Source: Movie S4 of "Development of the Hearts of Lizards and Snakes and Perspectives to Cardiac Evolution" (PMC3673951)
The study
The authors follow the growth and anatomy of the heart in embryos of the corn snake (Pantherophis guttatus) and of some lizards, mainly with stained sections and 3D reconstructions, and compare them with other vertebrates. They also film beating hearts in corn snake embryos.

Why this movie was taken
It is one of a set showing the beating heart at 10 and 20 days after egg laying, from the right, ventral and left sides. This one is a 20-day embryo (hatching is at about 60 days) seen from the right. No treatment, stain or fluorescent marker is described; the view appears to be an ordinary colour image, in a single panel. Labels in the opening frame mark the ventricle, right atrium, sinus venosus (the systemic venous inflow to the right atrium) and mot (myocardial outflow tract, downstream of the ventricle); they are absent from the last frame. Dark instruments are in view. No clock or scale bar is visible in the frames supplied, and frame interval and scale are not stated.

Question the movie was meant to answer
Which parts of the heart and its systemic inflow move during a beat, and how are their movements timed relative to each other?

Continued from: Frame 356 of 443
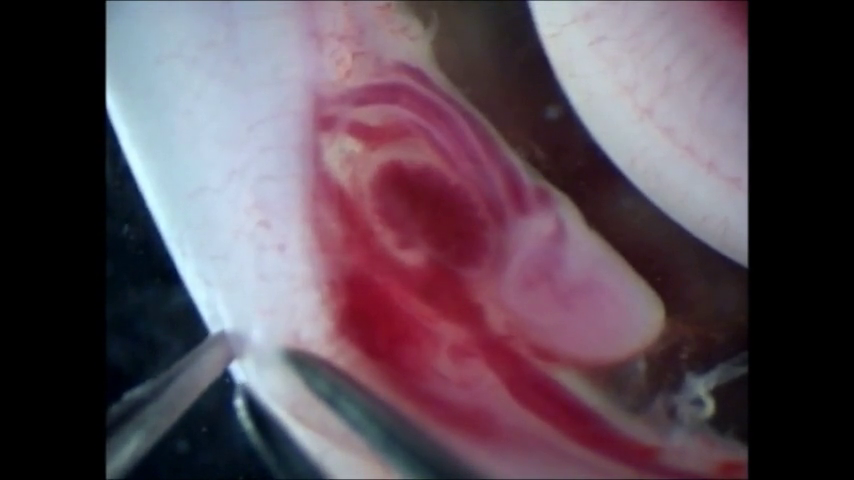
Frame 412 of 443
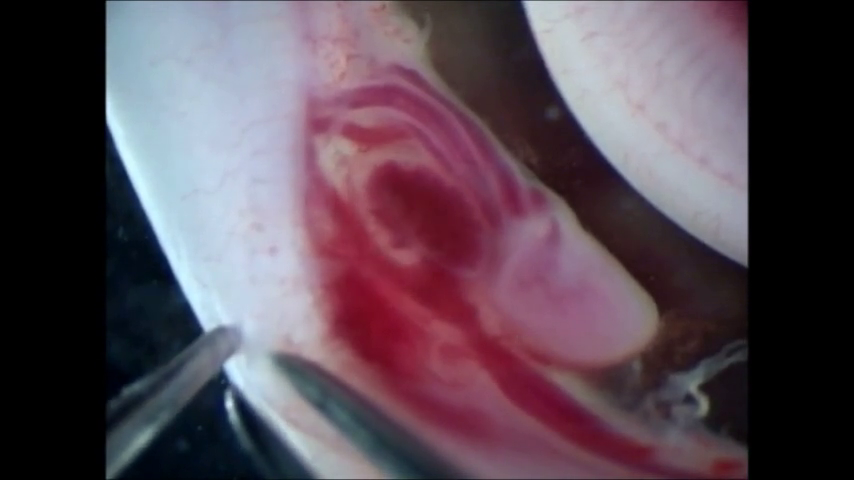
The heart completes another beat in the same order, again returning to a full right atrium, a pale ventricle and a narrowed sinus venosus. The sinus narrows about 59 frames after its last narrowing, so the rhythm is steady although the body wall is being held open.

The atrium empties and the ventricle fills from base to apex early in the interval. The ventricle then pales more gradually, beginning about 19 frames after the atrium started to shrink, and the mot fades to a white wall with it. The atrial pool meanwhile lengthens into a lobed shape. Throughout that slow atrial filling, the sinus band and probable anterior caval vein stay dark and wide, narrowing and paling only in the final step as the atrium swells abruptly. A brief, late emptying after a long full phase favours sinus contraction over passive drainage. Compression by the swollen atrium does not explain why the sinus band, early in this beat, again began to refill before the atrium shrank.

The large tailward vein stays filled and shows no clear contraction of its own. The whole embryo drifts slightly, so that shift is not cardiac.

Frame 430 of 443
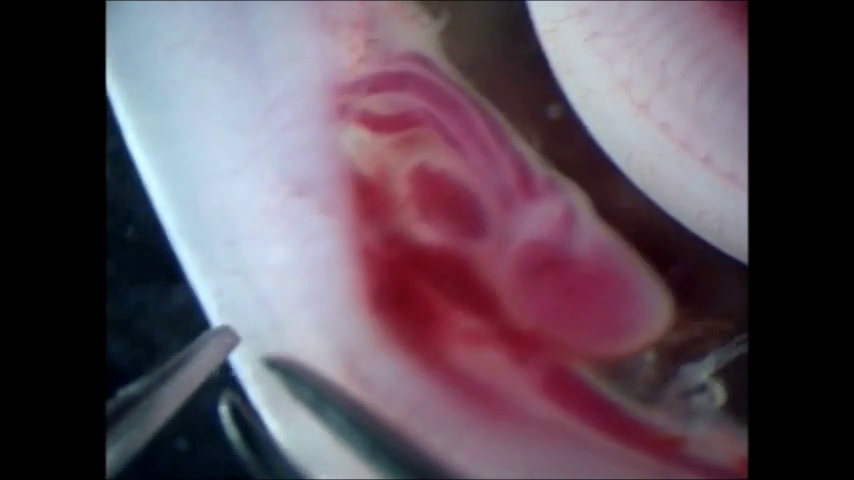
The right atrium empties into the ventricle again, with the sinus venosus changing ahead of it. The sinus band beneath the atrium starts to darken and widen while the atrium is still broad and the ventricle still pale. Only then, about five frames later, does the atrial pool draw in to a compact oval within a thick pale rim, as a dark blush appears near the ventricular base and spreads toward the apex.

A sinus compressed by the swollen atrium should recover mainly as the atrium shrinks. Its earlier refilling has now occurred in each of four beats and favours sinus contraction then relaxation. The probable anterior caval vein darkens slightly later, around atrial emptying, so for that part compression by the atrium cannot be excluded.

At the end the forceps' hold seems to slacken: the body wall slides back over the inflow and the heart shifts ventrally and blurs. The narrower exposed venous area is therefore covering, not contraction, while the ventricle's continued darkening still indicates filling.

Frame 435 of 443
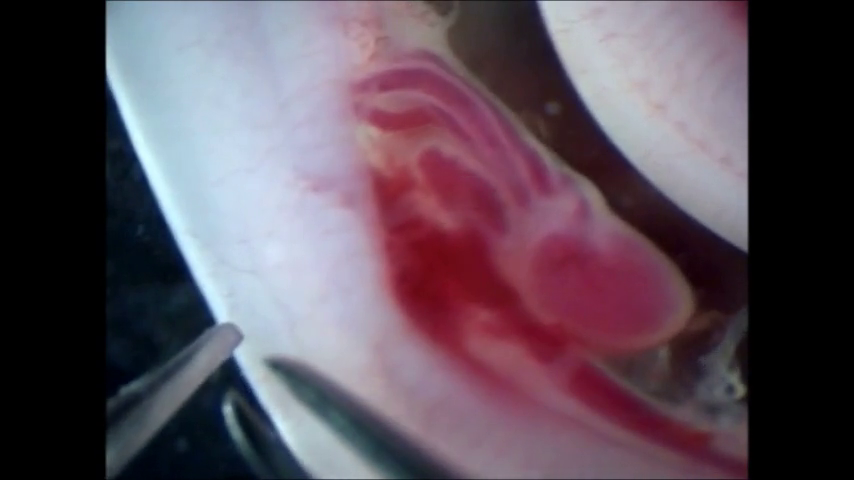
The heart completes ventricular filling and holds there. Blood that was darkest near the ventricular base is now spread almost evenly to the apex, while the right atrium stays drawn in as a small oval. Its slightly longer, notched outline could mark the first passive refilling, but sharper focus explains part of that. The mot still shows its thin blood streak and has not whitened, and the arterial channels do not clearly widen, so ejection is not yet visible.

The sinus venosus band beneath the atrium darkens and broadens, and the visible part of the space behind the atrium also stays blood-filled. This matches the reservoir phase of earlier beats: with the sinus relaxed, venous blood probably collects there while the atrium is still small.

The trunk, heart and body-wall edge drift ventrally together while the forceps barely move, so this is passive displacement. Focus returns, yet smooth body wall still covers the second inflow pool nearest the embryo's back, so the covering was real and not just blur.

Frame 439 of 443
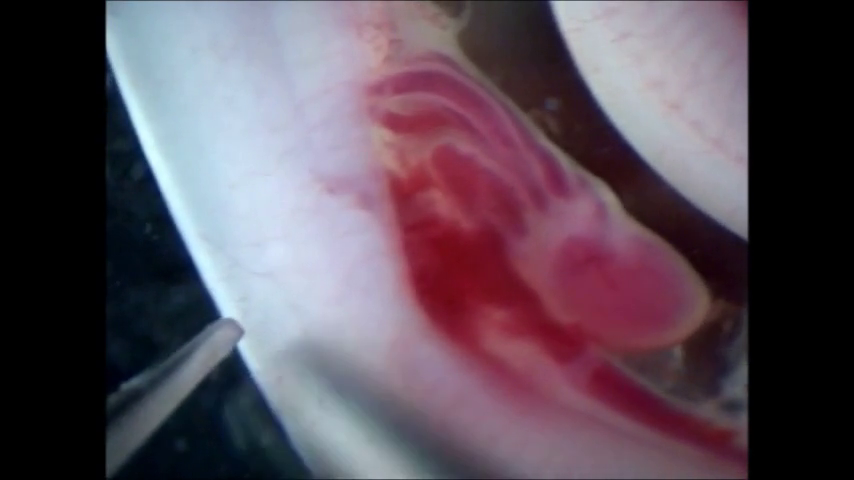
The heart is at the turn from filling to ejection, and no chamber makes a clear new movement. The ventricle still holds blood out to its apex. Its base now shows a slightly darker streak against a marginally paler apical half, which could be the first squeeze of blood from between the trabeculae, as in earlier beats. The difference is faint and its outline barely changes, so ejection is not established, and the mot and arterial channels show no pulse.

The right atrium keeps its slender, notched pool within a pale rim, while the sinus venosus stays broad and dark beneath it. This continues the reservoir phase seen in earlier beats, with no second sinus narrowing at this phase. The large tailward vein also remains filled.

In the last step the forceps lift out of focus and the trunk, heart and vessels shift ventrally together, so that displacement is probably released traction, not wall motion.

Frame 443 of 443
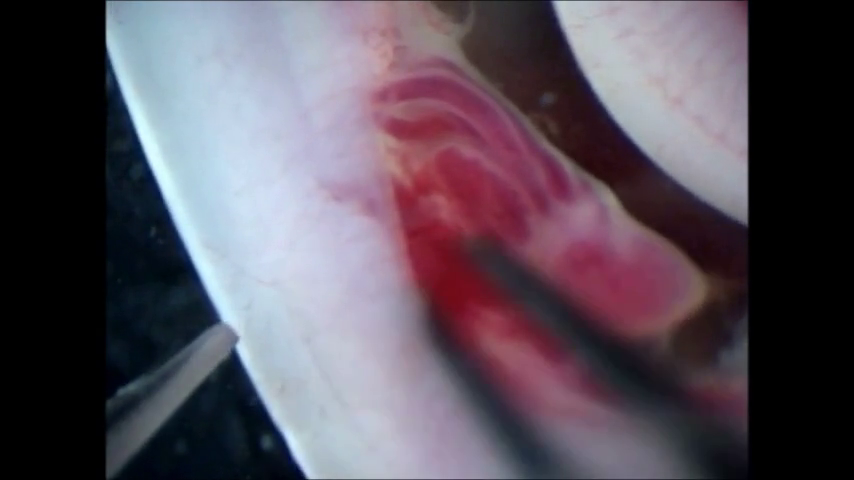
The ventricle is probably starting to eject, strengthening the faint hint in my last note. Its blood was nearly even out to the apex, but in the last two steps the apical half pales while a darker area remains near the base, the pattern that opened earlier ejections. The lower margin also draws in and the apex looks narrower. This comes as the forceps swing over the inflow, however, so pressure or tilt may contribute to the shape change. The arterial channels do not widen, and no pulse is seen.

The right atrium keeps its slender, lobed pool, as expected early in ventricular systole. The sinus venosus is still broad and dark until the blades cover it, so its later narrow appearance is not contraction.

Across the movie, the repeated order is sinus narrowing with abrupt atrial swelling, sinus refilling beside a still-full atrium, atrial emptying into the ventricle, then ventricular ejection with the mot whitening at its end while the sinus stays full. That favours active sinus contraction before the atrium's.

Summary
The heart works as a chain of pumps: the sinus venosus passes systemic blood to the right atrium, the atrium fills the ventricle, and the ventricle ejects through the outflow tract. Haemoglobin shows where blood is held. The opening is a held still; the beating heart appears from frame 151, when the labels vanish.

Each cycle takes 58 to 59 frames and is very regular. The sinus narrows as the atrium swells abruptly (starting near frames 233, 291, 350 and 409). The sinus band begins to refill about 7 frames later, and the atrium begins to shrink about 12 frames after the sinus narrowed. The ventricle darkens from base toward apex, then starts to pale about 19 frames after the atrium began to shrink, mainly apex first. The sinus stays full and the atrium lengthens slowly during ejection. Heart rate cannot be given. Nearly every sixth frame is a repeat, as when 25 frames per second is converted to 30; if playback is in real time, a beat would last about two seconds, but that is a guess. Early and final inflow changes coincide with handling, so the evidence comes mainly from frames 207–428. The movie ends with ejection probably beginning.

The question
The movie largely answers it. The sinus venosus, right atrium, ventricle and outflow tract all change in a repeated order. In four consecutive beats the sinus narrows with the ventricle already pale, and its band beneath the atrium starts refilling about 5 frames before the atrium shrinks. This favours sinus contraction just before atrial contraction over compression by the swollen atrium. In adult pythons, sinus pressure likewise rises after ventricular systole and before atrial contraction, helped by a sinuatrial delay [PMC5532247]. The space behind the atrium, probably an anterior caval vein or right sinus horn, narrows within about a frame of the sinus but refills only as the atrium shrinks, so there compression is not excluded. The outflow tract loses its blood with the ventricle, is whitest at the end of ejection (near frames 224, 280, 340, 398), and regains a visible lumen before the ventricle refills. The large tailward vein narrows by only about a tenth as the sinus narrows, which is not clear contraction. No travelling constriction was resolved along the inflow, and delays cannot be given in seconds.

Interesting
1. The ventricle pales strongly while its outline shrinks little (frames 258 and 286). Blood may be squeezed mostly from spaces between trabeculae. I am fairly confident of the pattern, less of the cause, because colour also depends on blood depth. Apical paling need not mean the apex is activated first: lizard ventricles are activated from base to apex [PMC3439475]. Volume imaging by high-speed optical coherence tomography, with optical mapping, could test both.

2. The probable anterior caval vein or sinus horn narrows with the sinus, while the large tailward vein barely changes (frames 348–358). In adult anoles and pythons, sinus activation stops at the pericardial reflection, and valves guard only the anterior horns [PMC5532247], so the boundary here may be where sinus muscle ends. Confidence is moderate. Staining for cardiac myosin or troponin would show where the muscle lies.

3. The outflow tract lumen reappears while the ventricle is still empty (frames 288–302). Blood may return from the arteries as the tract relaxes, before valves are competent. In early chick embryos, by contrast, the tract closes after ejection and prevents backflow [PMC3402486]. Confidence is low to moderate, because the lumen is a thin streak at the edge of view. Doppler imaging would show the flow direction.

